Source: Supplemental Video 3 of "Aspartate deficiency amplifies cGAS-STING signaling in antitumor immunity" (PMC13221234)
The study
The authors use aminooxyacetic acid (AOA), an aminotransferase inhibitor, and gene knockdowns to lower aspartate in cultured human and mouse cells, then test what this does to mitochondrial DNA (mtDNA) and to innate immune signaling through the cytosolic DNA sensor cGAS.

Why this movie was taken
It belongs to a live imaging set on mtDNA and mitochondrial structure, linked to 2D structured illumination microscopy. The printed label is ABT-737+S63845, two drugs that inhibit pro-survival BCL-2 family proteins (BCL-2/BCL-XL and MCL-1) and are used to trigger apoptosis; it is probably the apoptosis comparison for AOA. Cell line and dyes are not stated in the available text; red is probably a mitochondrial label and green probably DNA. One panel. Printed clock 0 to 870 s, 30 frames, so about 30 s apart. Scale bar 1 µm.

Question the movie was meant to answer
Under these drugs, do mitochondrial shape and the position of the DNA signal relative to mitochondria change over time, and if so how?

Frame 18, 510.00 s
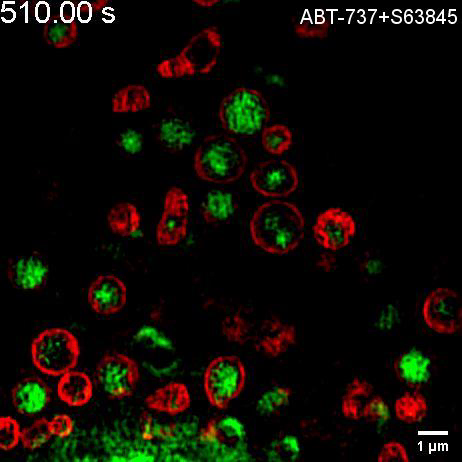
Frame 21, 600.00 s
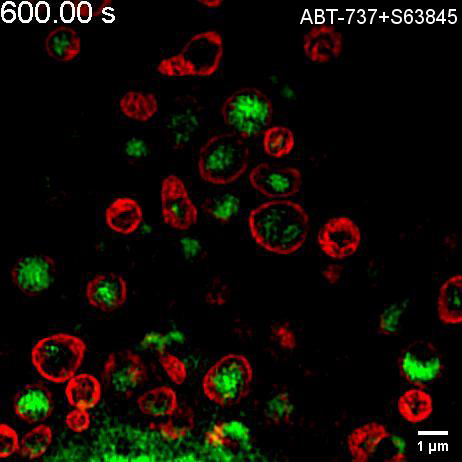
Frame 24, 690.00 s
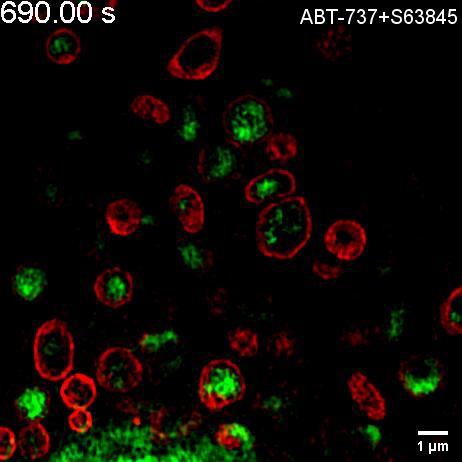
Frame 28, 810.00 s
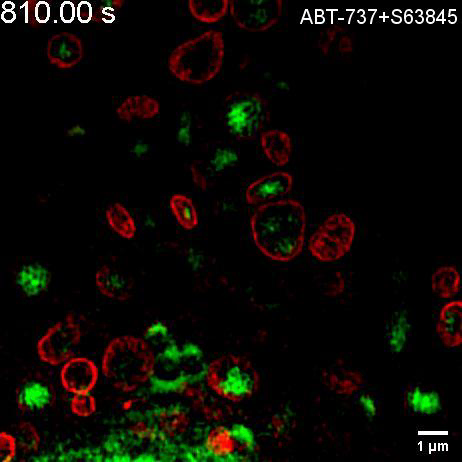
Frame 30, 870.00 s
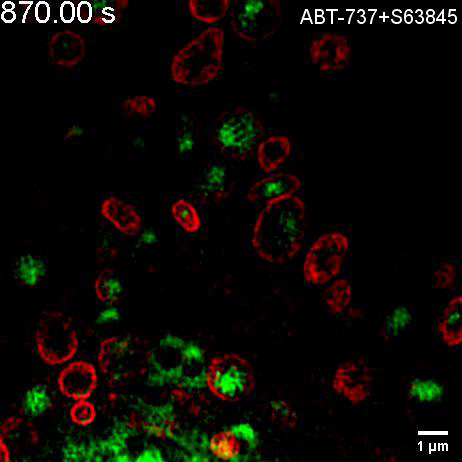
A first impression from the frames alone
Rounded mitochondria lose their spherical shape together in the second half. Frames: until about 300-500 s the trend is rounding. From about 540-600 s several already round mitochondria in different places become ovals, lenses or angular bodies: the largest goes from about 1.6 µm round to about 2.3 by 1.7 µm, the sphere beside the nucleus becomes an upright oval, the two-lobed one rounds and is oval again by 810-870 s, and small spheres become ellipses. Rims also look thinner and dimmer. Established: a membrane under osmotic tension tends toward a sphere, so a non-spherical swollen organelle has spare membrane area or is being pulled or pressed. Inference: a second phase in which matrix pressure falls (partial deflation, leak) or membrane area is freed from cristae, or in which cytoskeleton or contacts pull on slack organelles. The notes treat these deformations one by one, not as a shared switch. Tilt or a slow focus shift could contribute, but a section through a rigid sphere stays circular.

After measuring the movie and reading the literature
Some swollen mitochondria become oval, not in unison
In one cell given two apoptosis-inducing drugs, 6 of 12 swollen mitochondria that could be followed were clearly oval late in the movie, starting at different times over about five minutes, while at least 3 stayed round; the cause cannot be told from one optical plane.

Under ABT-737 plus S63845 most mitochondria in this cell are already swollen bodies when filming starts, at least 35 minutes after drug addition if the protocol was followed. The first reader saw round bodies become oval in the second half and suspected a shared switch, such as falling internal pressure.

The main tests of cause could not be run. There is one cell and one plane, no volume or cytoskeletal marker, and the mock and AOA movies end before the first onset. The one mock sphere that could be traced itself varies between aspect ratios of 1.05 and 1.30, so mild ovalness is not drug-specific.

The ovals are there. Of 12 bodies traced, chosen because they could be followed, 6 had a late median aspect ratio above 1.15. One of these began elongated, rounded, and elongated again. Dimming, blur and moved seeds left the well-traced bodies' shapes intact, although two of the six became unreliable in the last frames. Axes differ between bodies in the same frame, so drift of the image is not the reason. The largest body is only mildly oval (median 1.11).

They do not turn together. Onsets run from 510 to 810 s, or 570 to 810 s with a stricter threshold, and three bodies stay round throughout their tracks. General deflation is not shown either: the round bodies and the largest keep growing in section. Three bodies do lose section area late, and a volume loss of a few percent, enough for an aspect ratio of 1.4, would be invisible here.

I first favoured pressing between neighbours. One pair looks like it: the upper body flattens with its short axis aimed at the largest one as their outlines meet. But the test went against contact as the general cause. The partner's axis does not match, the gap and the shape do not change together frame to frame, and bodies with a close traced neighbour are no more often oval (4 of 6) than those without (3 of 4). What remains is a mixture of local forces, slight slack and changing section angle that the movie cannot separate.

The paper shows stills at 510-570 s in Figure 4G, about DNA leaving mitochondria, and does not describe these shapes. The nearest paper I opened already derives sphere-to-ellipsoid change from small membrane-area differences. I judge this a small new instance of known behaviour: real ovals, no shared switch, cause open.

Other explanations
1. Shared second phase of deflation or slackening (the reader's main idea), about 0.08. For: all clear onsets fall in the second half; B, C and F lose section area late. Against: onsets spread over about 300 s; I, J, K stay round; A, D, H enlarge while elongating. Not excluded: AR 1.4 at fixed area needs only a 2.8% volume loss, too small to see in 2D.
2. Tilt or focus drift of already non-spherical bodies as the main cause, about 0.2. For: single plane; F goes 1.10 to 1.59 in two frames as area falls; B, C and G dim or shrink at the end. Against: some non-sphericity must already exist; C changes shape at constant area and A at rising area. Untested without 3D.
3. Cytoskeletal pulling as the main cause, about 0.1. For: F and G have no traced neighbour within about 0.9 µm; axes vary. Untested: no marker.
4. Area freed from cristae: a possible source of slack, not measurable here, overlaps all of the above.
5. Light damage adding to swelling: possible (30 exposures, red falls 43%). The shorter mock and AOA movies show no field-wide rounding; not a test at 510-870 s.
6. Pure tracing or bleaching artefact for the whole set: under 0.03; for C and G in the last frames it matters.

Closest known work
Nearest, PMC12211560 (opened by passages): a model in which a small inner/outer membrane area difference turns a sphere into a prolate ellipsoid, with live super-resolution support. Same: sphere-to-ellipsoid change from little area. Differs: no drug, no swelling time course. Left as new: only that some swollen mitochondria under ABT-737+S63845 become oval one by one, in one cell.
PMC6120664 (opened by passages): same inhibitors; outer membrane pores widen, inner membrane extrudes, mtDNA escapes. Differs: passages read report no swollen spheres turning oval.
PMC10691360 (opened by passages): fast SIM of photo-oxidised mitochondria, phases of fluctuation, swelling and shortening. Differs: no later ovals in passages read.
PMC13192729 (opened by passages): live matrix swelling and shrinkage by dark field. Differs: volume by scattering, not shape.
PMC9907107 (opened by passages): PK Mito Orange; a more phototoxic analogue causes swelling. Bears on light damage.
PMC10008531 (search abstract only): cytoskeleton and mitochondrial shape fluctuations.

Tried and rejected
Threshold/watershed segmentation: noisy from rim gaps and merging. E and N excluded (fit failure; lost after f22); G f29-30 and single frames of K, M, H are mis-fits. My first reading, contact as the clearest general cause, was tested and dropped: no association with having a close neighbour, no frame-to-frame coupling of gap and AR, and A's axis does not fit. Distance to any nearby signal was uninformative, since most values sat near the 0.09 µm exclusion floor. Deflation from area: mixed (falls in B, C, F; rises in A, D, H). Dimming, blur, seed placement and common axis tested as artefacts.

